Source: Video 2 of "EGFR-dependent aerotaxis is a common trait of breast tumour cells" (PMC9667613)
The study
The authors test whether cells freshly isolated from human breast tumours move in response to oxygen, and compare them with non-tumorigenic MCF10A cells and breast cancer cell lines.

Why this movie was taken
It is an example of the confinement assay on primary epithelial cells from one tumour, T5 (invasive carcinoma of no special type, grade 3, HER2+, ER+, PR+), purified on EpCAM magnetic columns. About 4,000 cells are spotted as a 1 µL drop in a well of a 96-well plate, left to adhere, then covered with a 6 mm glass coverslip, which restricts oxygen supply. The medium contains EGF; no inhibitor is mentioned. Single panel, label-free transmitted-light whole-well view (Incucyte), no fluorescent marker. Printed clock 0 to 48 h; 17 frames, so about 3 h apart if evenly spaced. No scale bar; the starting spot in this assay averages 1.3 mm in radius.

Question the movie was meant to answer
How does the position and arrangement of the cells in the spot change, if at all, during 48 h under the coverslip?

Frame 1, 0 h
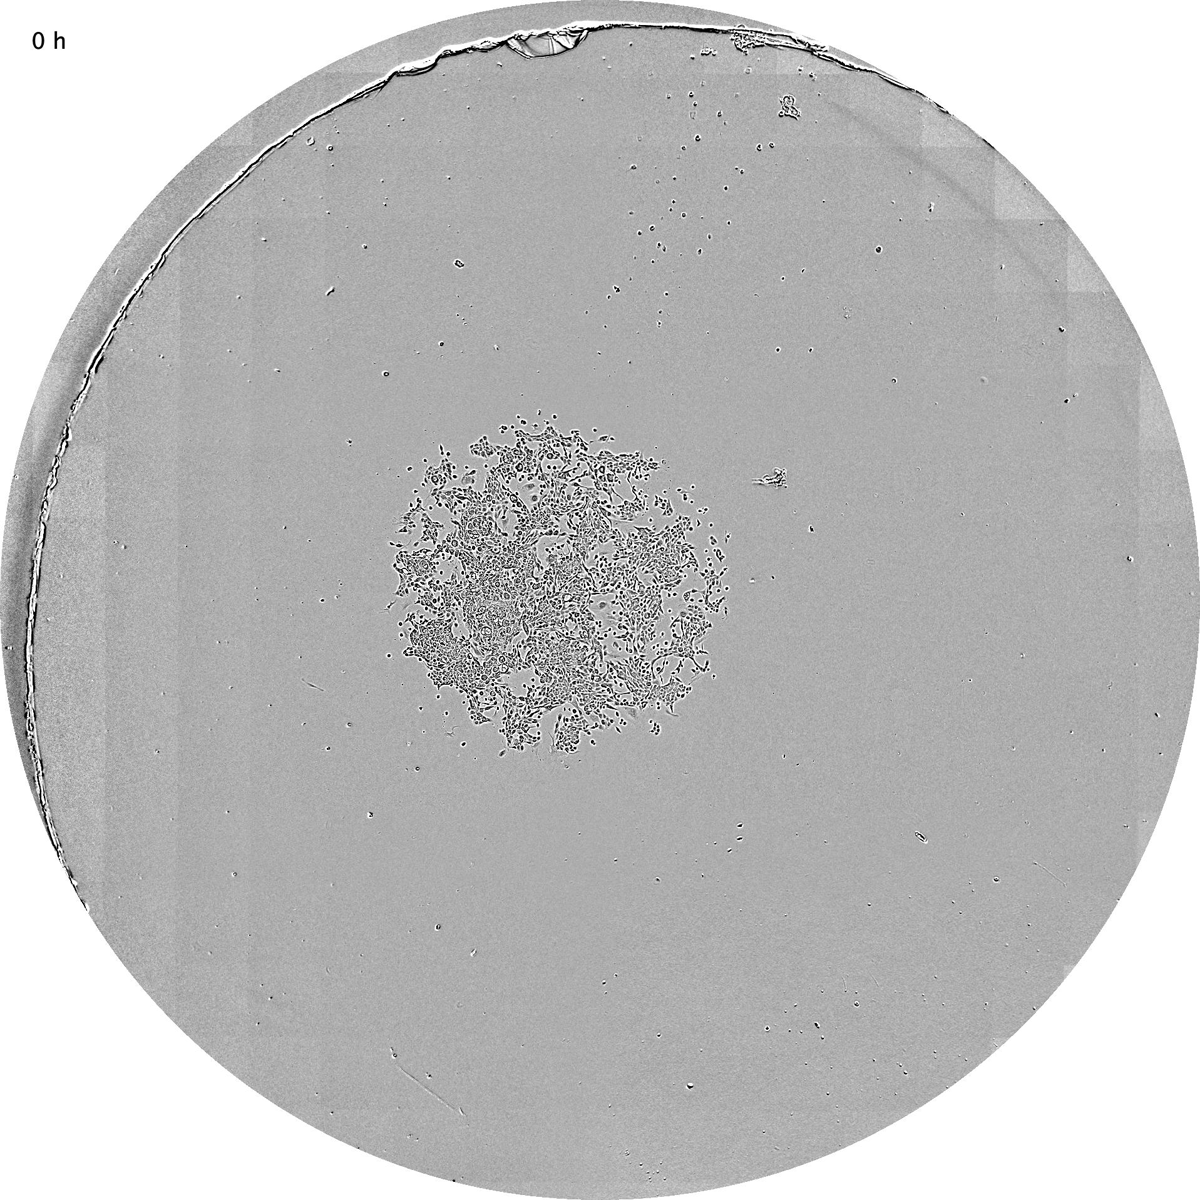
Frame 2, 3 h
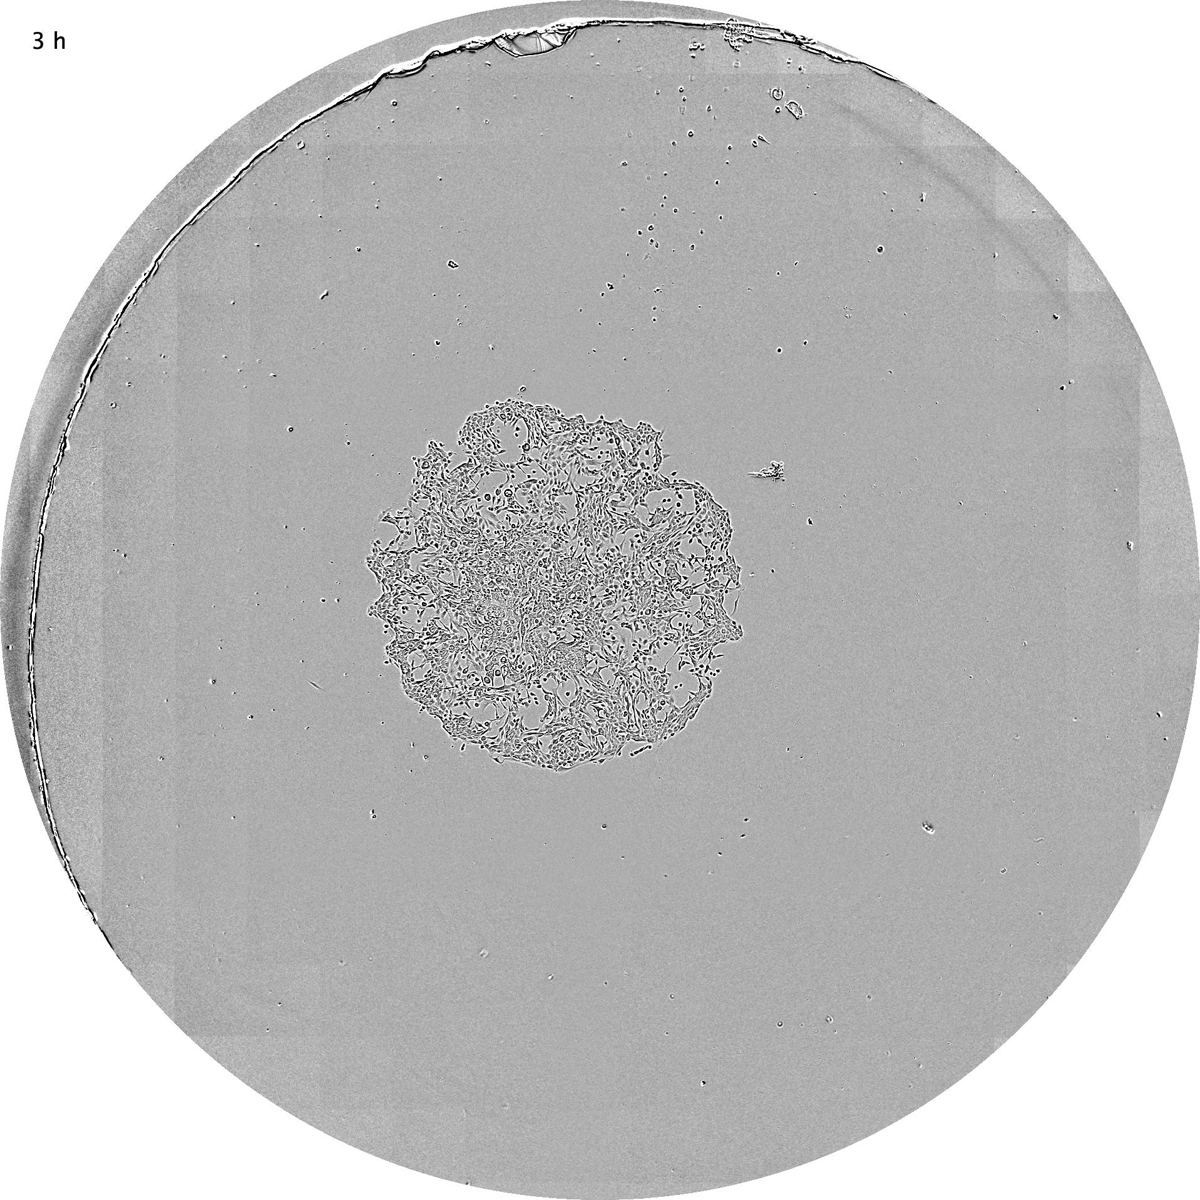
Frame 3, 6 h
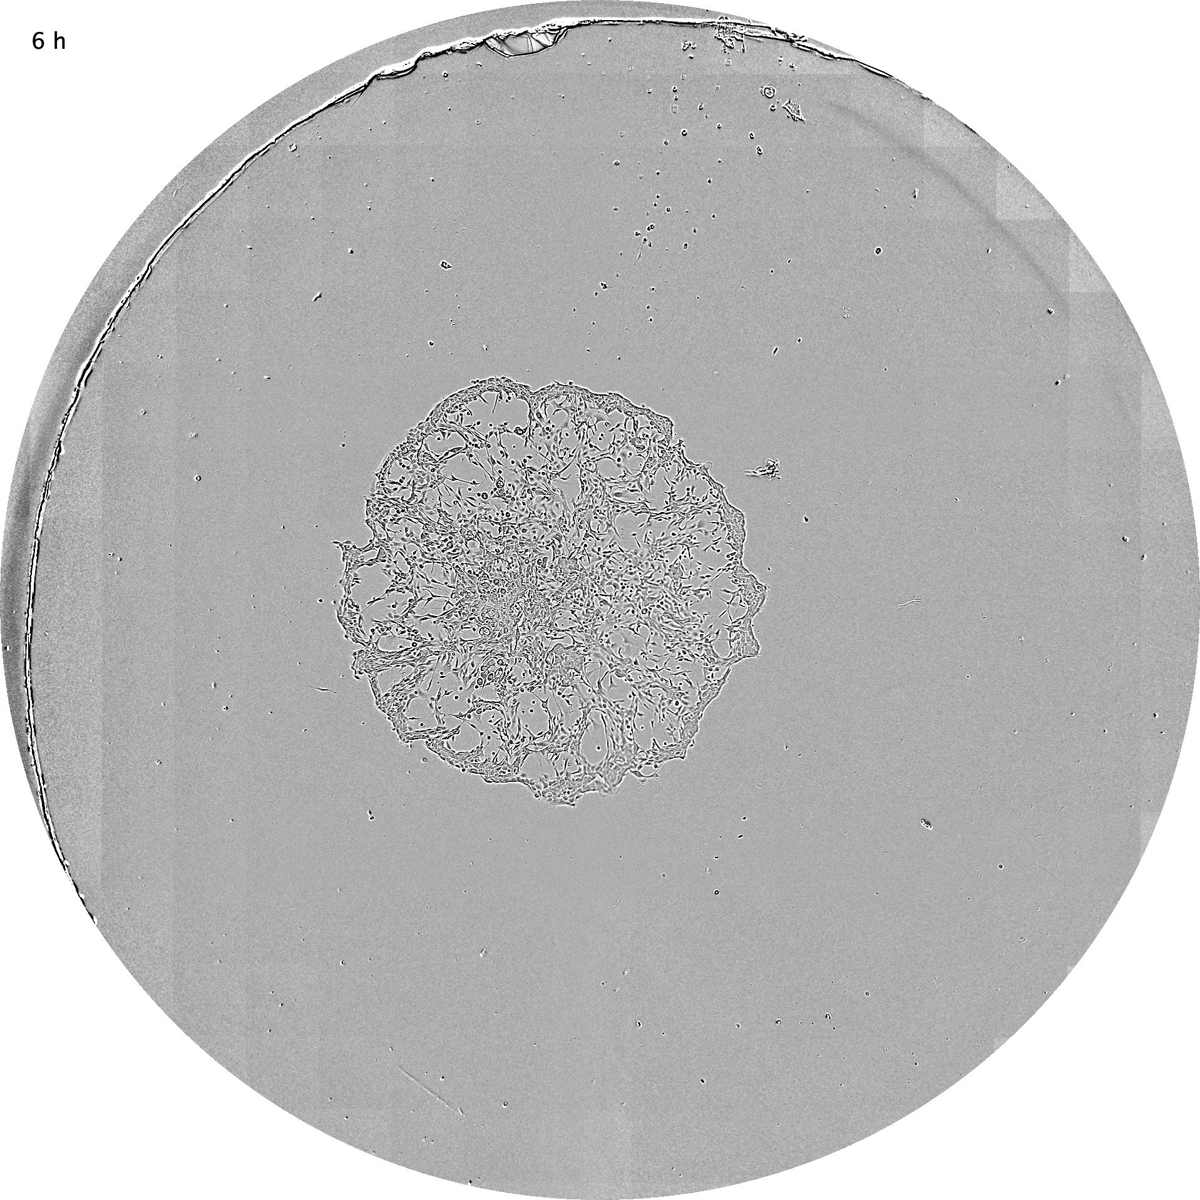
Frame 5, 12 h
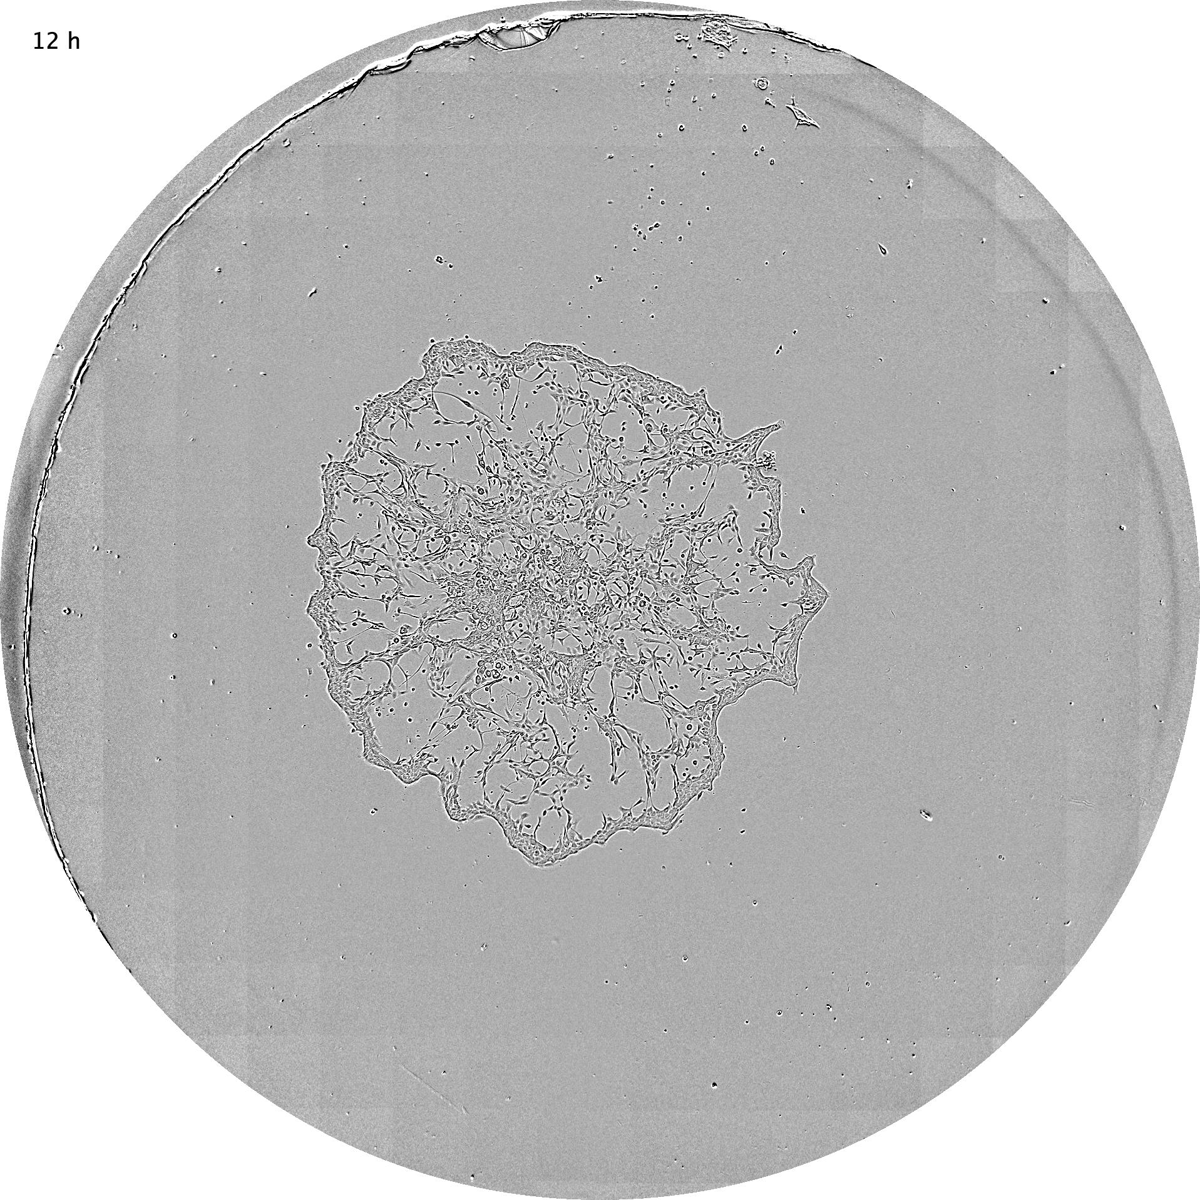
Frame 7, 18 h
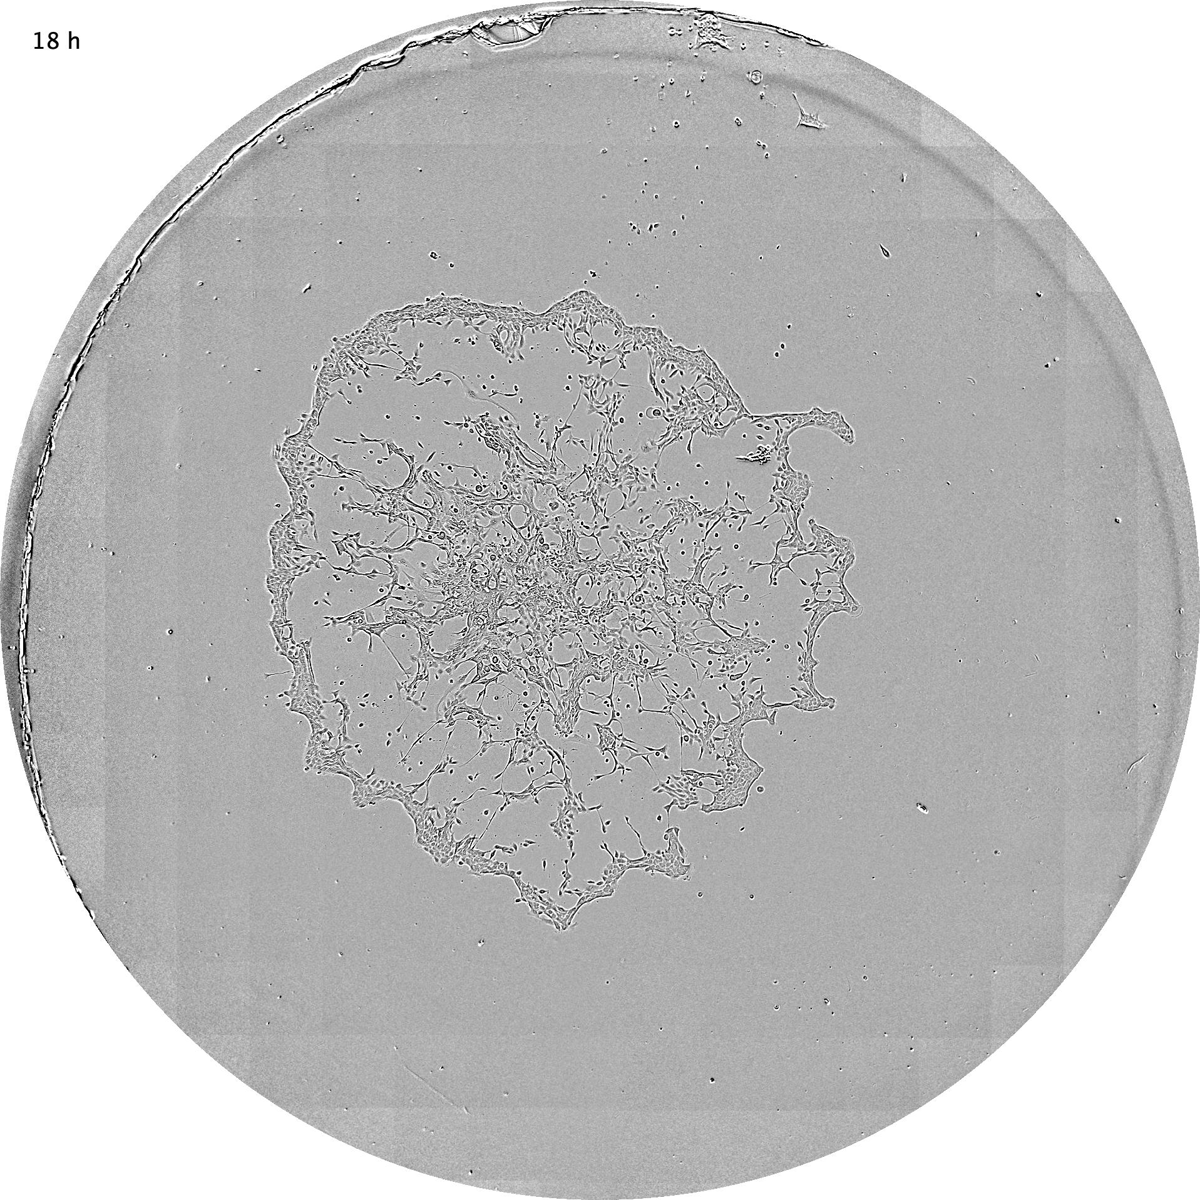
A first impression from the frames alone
Primary tumour cells turn a patchy spot into a self-maintaining travelling ring. Frames: the margin is scalloped arcs by 3 h and an almost closed band by 6 h. The band stays a few cells thick as mean radius grows roughly threefold, at a nearly steady pace until about 42 h. Most tethers to the core are gone by 24 h, yet the circumference keeps growing. Established: confined respiring cells, including MCF10A, can form outward-moving fronts in self-generated oxygen gradients. Inference: once separated from the core, the band must keep its cells by division, by spreading, or by overtaking stray cells. The balance between gain and loss behind the band is not explained by the background.

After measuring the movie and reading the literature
Tumour-cell ring travels outward but slowly thins
In the one well filmed, breast tumour cells trapped under a coverslip form a ring that moves outward at a steady pace while slowly thinning; the paper already shows this ring, and this movie cannot tell whether cell division feeds it.

What could not be tested comes first. No movie shows an unconfined spot, and oxygen, cell division and ring cell number were not measured in this well. My automatic cell count failed its own check.

Seen in 1 T5 well over 17 frames: the spot is patchy at 0 h, has scalloped arcs at 3 h and a nearly closed rim by 6 h. A band distinct from a sparser zone behind it exists only from 9 h. Median radius grows 3.2-fold, at about 34 um/h using Video 3's scale. The sector clear of the glass edge shows no slowing at 42 h.

The band is not strictly constant. Its area per unit arc falls after 24 h in every setting tried, by 11 to 33%. Weaker late texture may explain part of this, and the right-hand sector is nearly flat to 42 h with a narrow window. Breaks appear at 24, 33-36 and 45 h; one isolated fragment rejoined by 39 h. Tethers go early on the left and top, later on the right.

The ring repeats in 2 of 2 other confined liquid-medium movies, T7 and MCF10A, and the band also thins there. It is absent in 2 of 2 Cultrex movies.

The best explanation is the authors' own: marginal cells follow an oxygen gradient that the group makes by breathing and carries outward. The paper calls the pattern ring-shaped and plots T5 with a peak near 2.3 mm. All six T5 drug treatments shorten or abolish the outer peak in the mean curves. Yet some ring, arc or rim remains in all six images, including a closed ring under antimycin. So the oxygen pathway is supported for distance; rim formation may owe more to cohesion, which is untested.

How the ring is supplied stays open. Covered area outside the core rises far more than core area falls after 24 h, so division, spreading or release from piled-up clusters contributes. Overtaking strays is negligible. Against division as the main supply: area per arc falls, and blocking proliferation did not change MCF10A migration. For it: in Dictyostelium the same reasoning, a constant ring on a growing circumference, was published in 2021 with division as the answer.

The ring is therefore in the source paper, and its upkeep is a known question from another organism. What is left as new is modest: slow thinning in three wells and one rejoining event.

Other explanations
These can overlap, so the figures need not add up.
1) Division within the band as main supply (about 20%). For: band and trailing area both rise. In Dictyostelium, models without division slow and stop. Against: band area per arc falls; no mitosis could be followed at 3 h steps; in MCF10A mitomycin did not block the migration.
2) Spreading of a fixed set of ring cells as main cause (about 25%). For: width and area per arc fall. Against: ring cells look packed and of similar size from 12 to 45 h by eye in 12 crops, and cells accumulate behind. Untested by count.
3) Supply along tethers, important after 24 h on the right (about 30%). For: strands to 36 h, and the right sector thins later. Against: left and top arcs lack tethers and still travel.
4) Overtaking stray cells (under 3%): only 15 mask-positive spots, many of them debris, lie outside the spot in the 150-degree sector at 0 h.
5) Epithelial cohesion or ordinary outgrowth: about 15% as the cause of the travel, and plausible for the rim. For: rims persist in all six T5 treatments. Against: shorter travel in all six; sparse unconfined cells move randomly.
6) Artefact: under 2% for the ring; about 30% that defocus or weaker texture explains much of the measured thinning.

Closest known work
PMC9667613 (source, opened): same ring, same cells, same explanation; no account of how the ring is kept supplied.
PMC8378850 (Cochet-Escartin 2021, passages opened): nearest for upkeep. Covered Dictyostelium spots make a ring of constant speed, width and density that leaves cells behind; the authors infer division from the growing diameter, and without division their model ring slows and stops. Same argument as the first reader's. Differs: amoebae, and T5 is a cohesive ribbon that thins somewhat.
PMC6208388 (Deygas 2018, passages opened): confined MCF10A and other cells move towards oxygen; mitomycin neither prevented nor increased it. Same assay; no ring upkeep in the passages read.
What is left as new: modest thinning in 3 of 3 wells, and one break-and-rejoin event in T5.
PMC8650612, PMC10307954, PMC7066204: seen in search only, not opened.

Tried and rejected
Dark-spot counts as ring cell numbers: about 350 at both 24 and 48 h, but a check shows dots on outlines and missed flat cells. Automatic gap test: no usable result for T5 after 6 h, so breaks are by eye. Angular coverage: saturated. Drift correlation: unusable in two of three patches. A single figure of -21% for thinning: widened to -11% to -33% after changing settings. Left/top arc late: excluded because of the glass edge and doubled stitching texture. Slowing at 42 h: not found in the clear sector. Overtaking strays: too few. Searches for the upkeep question found nothing closer than the Dictyostelium paper.

